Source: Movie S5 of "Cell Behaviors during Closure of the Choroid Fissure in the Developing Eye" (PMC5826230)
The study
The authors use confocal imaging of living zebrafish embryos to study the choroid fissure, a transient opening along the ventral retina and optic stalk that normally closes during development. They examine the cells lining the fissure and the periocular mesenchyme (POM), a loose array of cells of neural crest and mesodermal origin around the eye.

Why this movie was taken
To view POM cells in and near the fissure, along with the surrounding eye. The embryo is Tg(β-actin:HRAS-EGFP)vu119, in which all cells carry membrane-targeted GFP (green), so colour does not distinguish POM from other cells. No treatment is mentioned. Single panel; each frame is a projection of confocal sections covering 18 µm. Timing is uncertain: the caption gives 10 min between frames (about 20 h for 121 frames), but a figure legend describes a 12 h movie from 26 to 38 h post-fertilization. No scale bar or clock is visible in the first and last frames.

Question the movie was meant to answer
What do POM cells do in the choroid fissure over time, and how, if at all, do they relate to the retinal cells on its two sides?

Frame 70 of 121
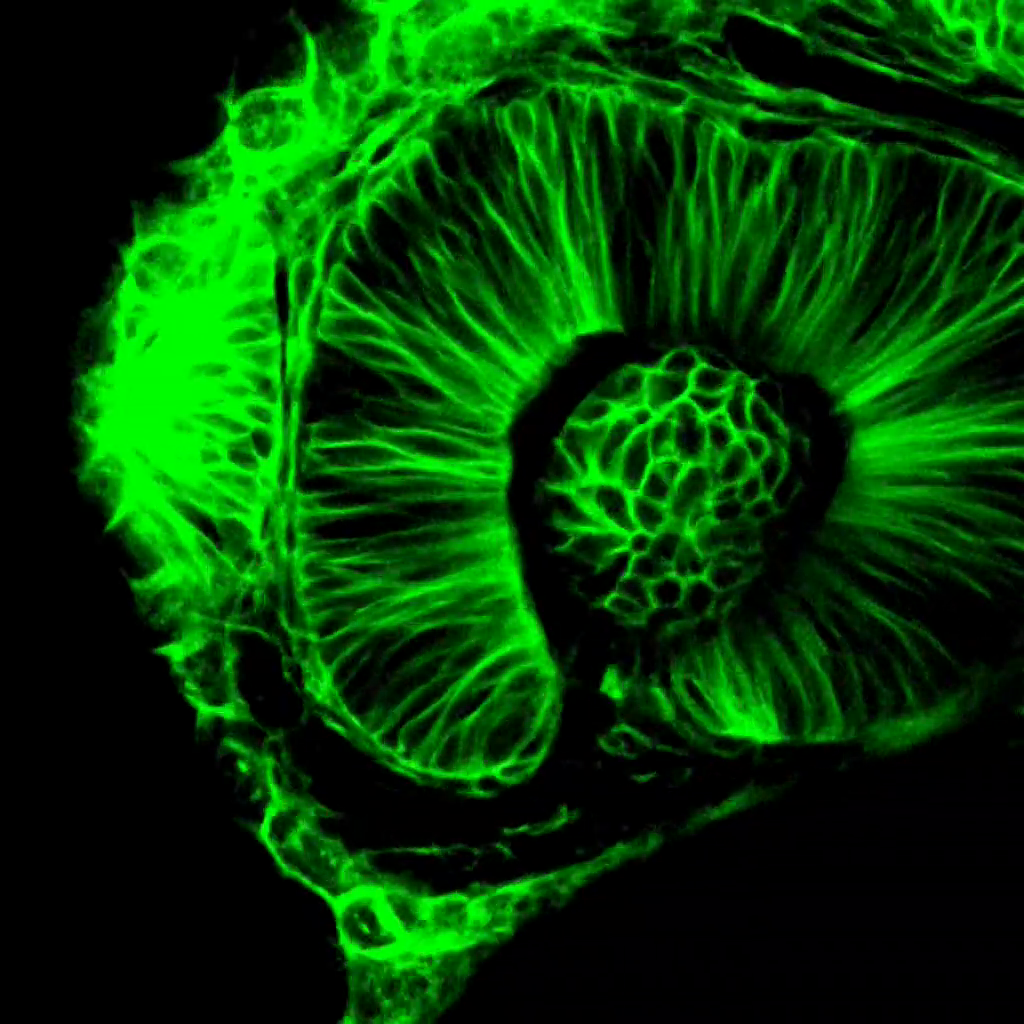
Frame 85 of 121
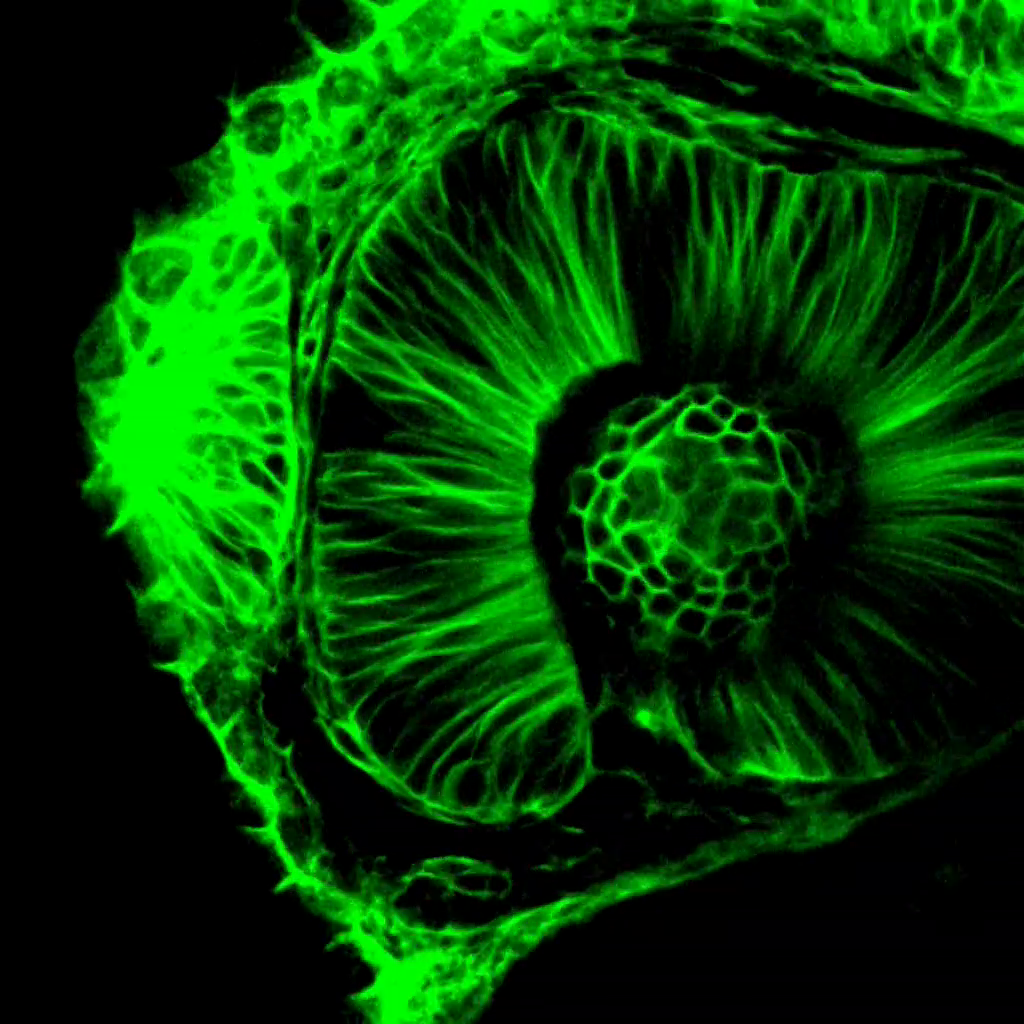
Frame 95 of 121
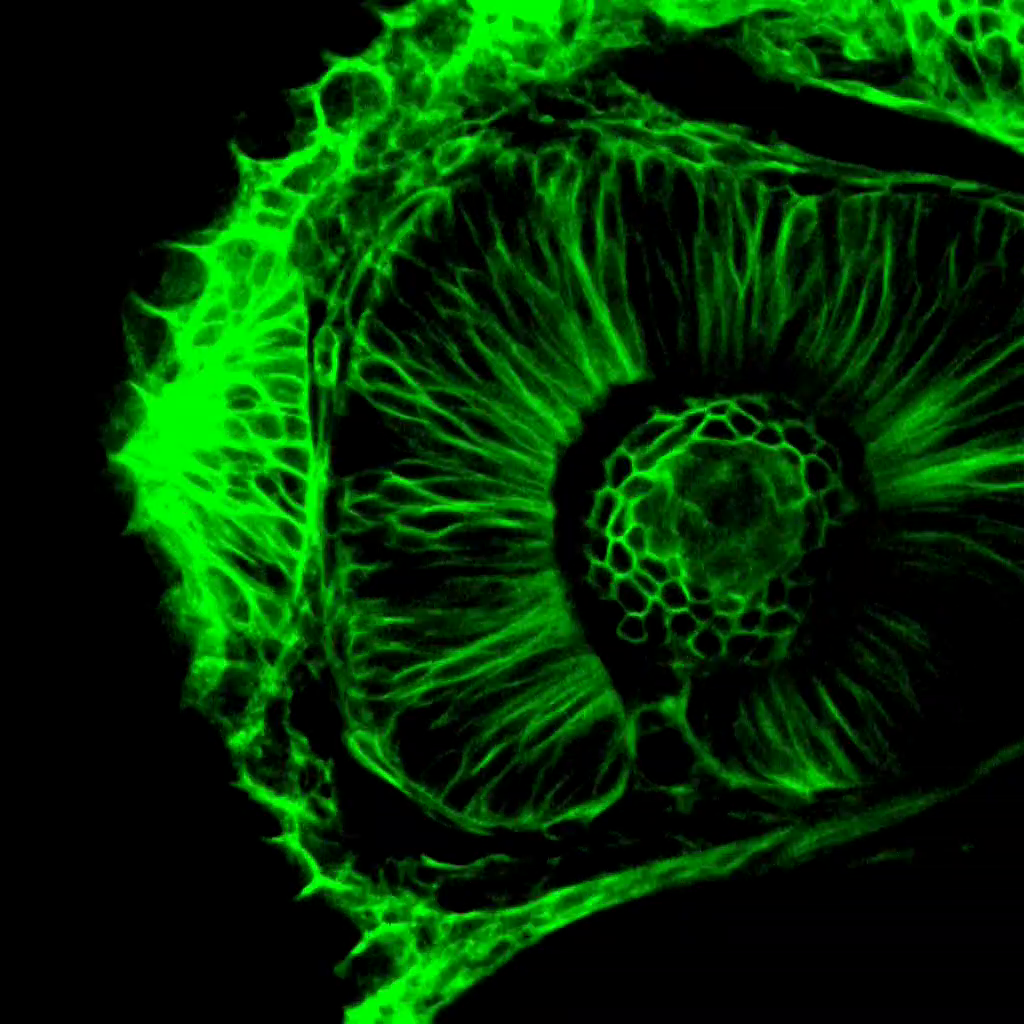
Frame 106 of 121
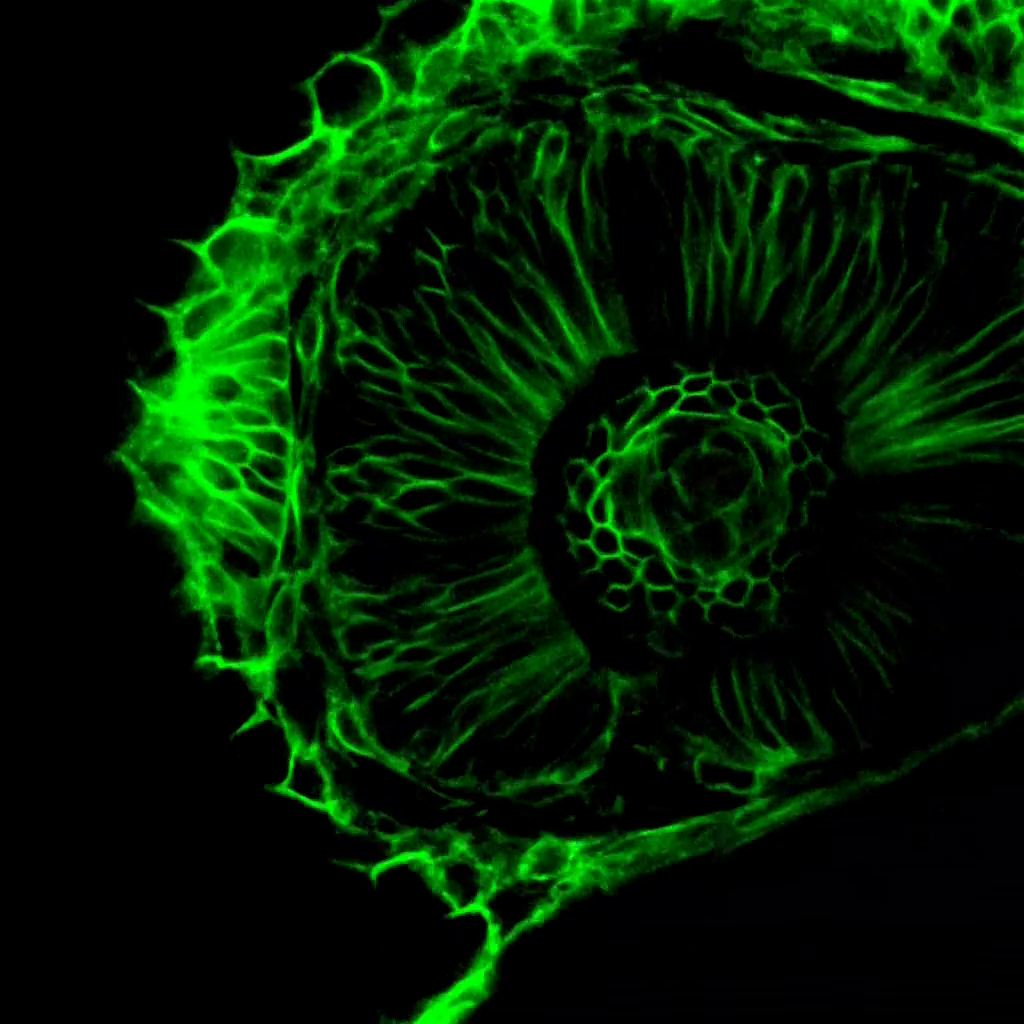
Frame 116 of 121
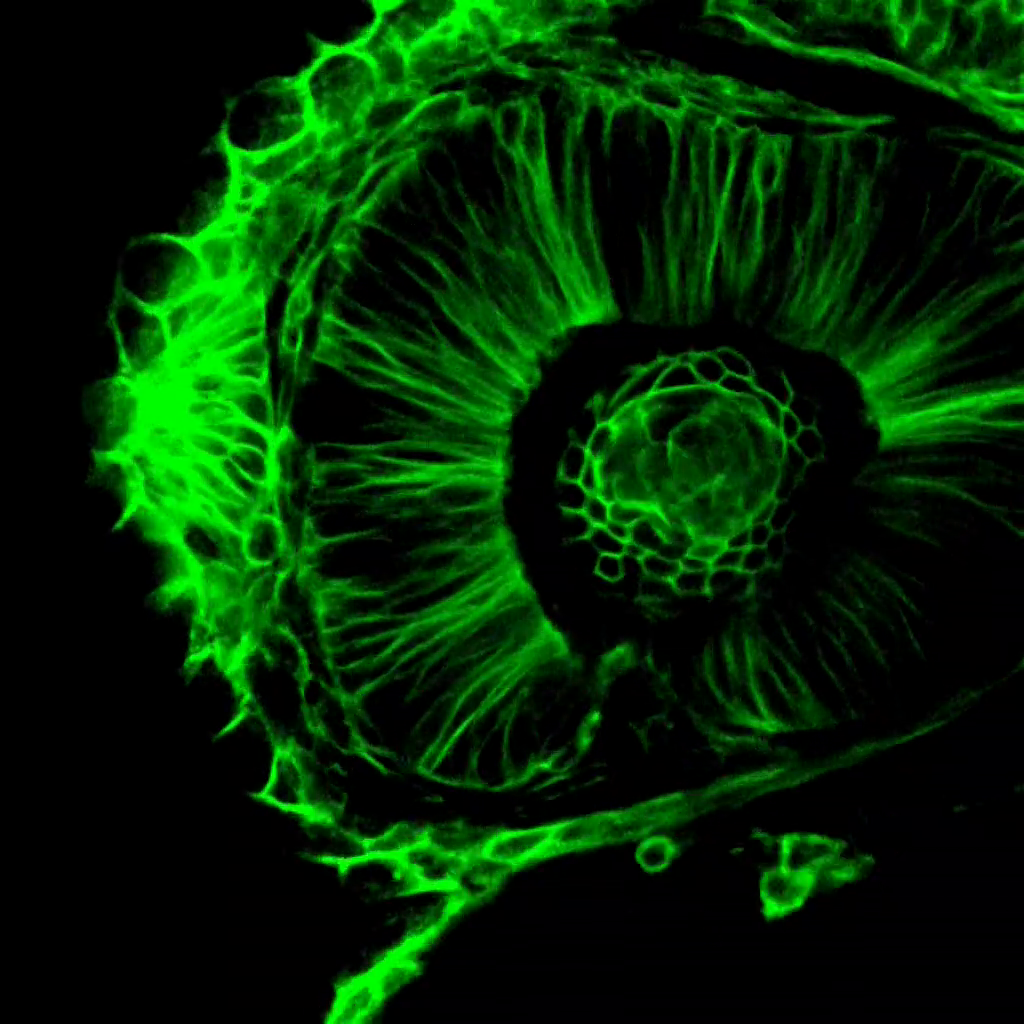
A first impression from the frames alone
An arch encloses a rounded space between the lips and sends a strand toward the lens. Seen: a fine process from the columnar lip meets a compact body beside the blunt lip. By frame 90 they form a smooth arch. By frames 95-97 a lower membrane closes off a rounded space and a strand rises toward the lens. By frame 103 the space is largely lost. Known: hyaloid vessel cells pass through the fissure, and margin cells have been reported to make first contact over a hyaloid vessel. Inference: this could be a vessel cross-section, a mesenchymal bridge, or the first reach of lip cells over a vessel that then fails. A reversible first contact would be the most interesting reading.

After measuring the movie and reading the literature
A thin cell bridge spans the eye's gap
In one developing fish eye a thin membrane bridge spans the gap between the two retinal edges for at least 16 frames, but the space beneath it closes off only at an abrupt image jump and the bridge finally disappears while the nearby tissue shifts, so one label without depth cannot say whether a contact between the edges formed and failed.

Tests that would settle this come first: a vessel or retinal marker, a lumen test and the full depth stack. None exists for this movie. The report rests on one event in one eye.

The choroid fissure lets mesenchyme and vessel precursors enter the eye before the retinal lips join. The first reader saw an arch form between the lips, enclose a space, send a strand to the lens and vanish.

The arch is real: it separates the space from the lens side in 16 of 16 frames from 88 to 103, and brightens before any image jump. It does not start afresh at 86; fissure cells and membrane fragments occupy the site earlier.

Enclosure is less secure. The floor is a barrier of at least 0.10 in 5 of 5 frames 95-99 and weaker in 7 of 7 frames 88-94. It strengthens in one step between 94 and 95, when all 7 windows across the eye also change abruptly. That may be refocus, slip or a missed interval. Earlier frames of the movie contain larger changes, so the cause is untested. The strand predates the step.

The loss is not simply an artefact, contrary to my first reading. The floor opens at 100-101 while the image is quiet. The drift-corrected roof falls from 0.35 to 0.00 between 100 and 106, while lens-cell outlines hold at 16 with a threshold of 0.2 and fall from 12 to 5 at 0.4. General dimming is therefore insufficient. Skin steps worsen from 103, and the ventral retina and blunt lip change abruptly at 106-107, so a local shift of plane remains possible for the last part. A bridge-like body seen at 112-117 passes 0.2 in only 1 of 6 frames, which does not show that the bridge persisted.

Flow is not seen: the space is nearly empty in 5 of 5 measured frames from 90 to 97, while the S4 lumen is streaked in 6 of 6. Clipping to black means an unperfused vessel stays possible.

The best inference is a mesenchymal or vessel-forming process touching both lips. The source paper reports such processes in this movie; Figure 1J shows earlier examples, and the other figures do not show this experiment. Lip cells meeting over the hyaloid vein are known from marked cells, deeper in the eye. What remains new is one unidentified, transient arch. The reversible-contact reading is neither shown nor excluded.

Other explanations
1. Hyaloid vessel profile, unperfused or clipped (about 20%). For: position, rounded shape, strand toward lens. Against: the space is nearly empty in 5 of 5 frames measured from 90 to 97 (mean 0.07-0.60, p99 at most 18), whereas the S4 lumen reads mean 36-103, p99 132-193, streak index 3-4 in 6 of 6 frames. Caveat: 36-41% of pixels in the frames measured from 90 to 97 are exactly zero, so dim signal is lost; labels and displays differ. 
2. Retinal lip (pioneer) cells reaching over a vessel (about 12%). For: upper position, continuity with lip outlines, a lip cell reaching across in S3. Against: body traced from within the fissure; known first contact lies proximal, behind the lens, while this plane cuts the lens. 
3. Lip contact that truly withdrew (about 6%, raised from 3%). For: floor opened in quiet frames and roof loss exceeds general dimming. Against: lip origin not shown; ventral plane shift overlaps the final loss. 
4. Dark space is one membrane-labelled cell body (about 7%). Against: roof and floor appear and go at different times.

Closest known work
Nearest: PMC5826230 (source, opened): same movie, mesenchymal processes contacting both lips. Left as new: only the particular arch, its brief enclosed space and its later loss, one unidentified event. 
PMC7215994 (opened): pioneer cells make first contact over the hyaloid vein. Same: membranes meeting above a rounded space. Differs: marked cells, flow in the lumen, proximal site, contact that goes on to fuse. 
PMC8920261 (passages): fissure fuses around the vessel; vessel 13.5 um wide at 24 hpf, larger than this space if it is roughly 8 um (by-eye calibration). 
PMC7829581 (review passages): vessel at this level; protrusions are transient. 
PMC7311462 (passages): vessel cells pass the fissure 24-32 hpf. 
PMC5405983 (passages): ocular vessel formation; no arch in passages read.

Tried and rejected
My earlier claim that the loss was 'mostly drift and dimming' is withdrawn: a lens-cell control and drift-corrected roof and local step correlations show that dimming alone is insufficient and that the floor opened before the disturbance. A claim that the bridge clearly returns at 112-117 is also narrowed: barrier above 0.2 in 1 of 6 frames. First thresholded enclosure test missed spaces visible by eye and is not counted. Hand-placed seeds affect frames 72-84, so those zeros do not deny earlier enclosure. Time per frame is unresolved (10 min caption, 12 h legend).

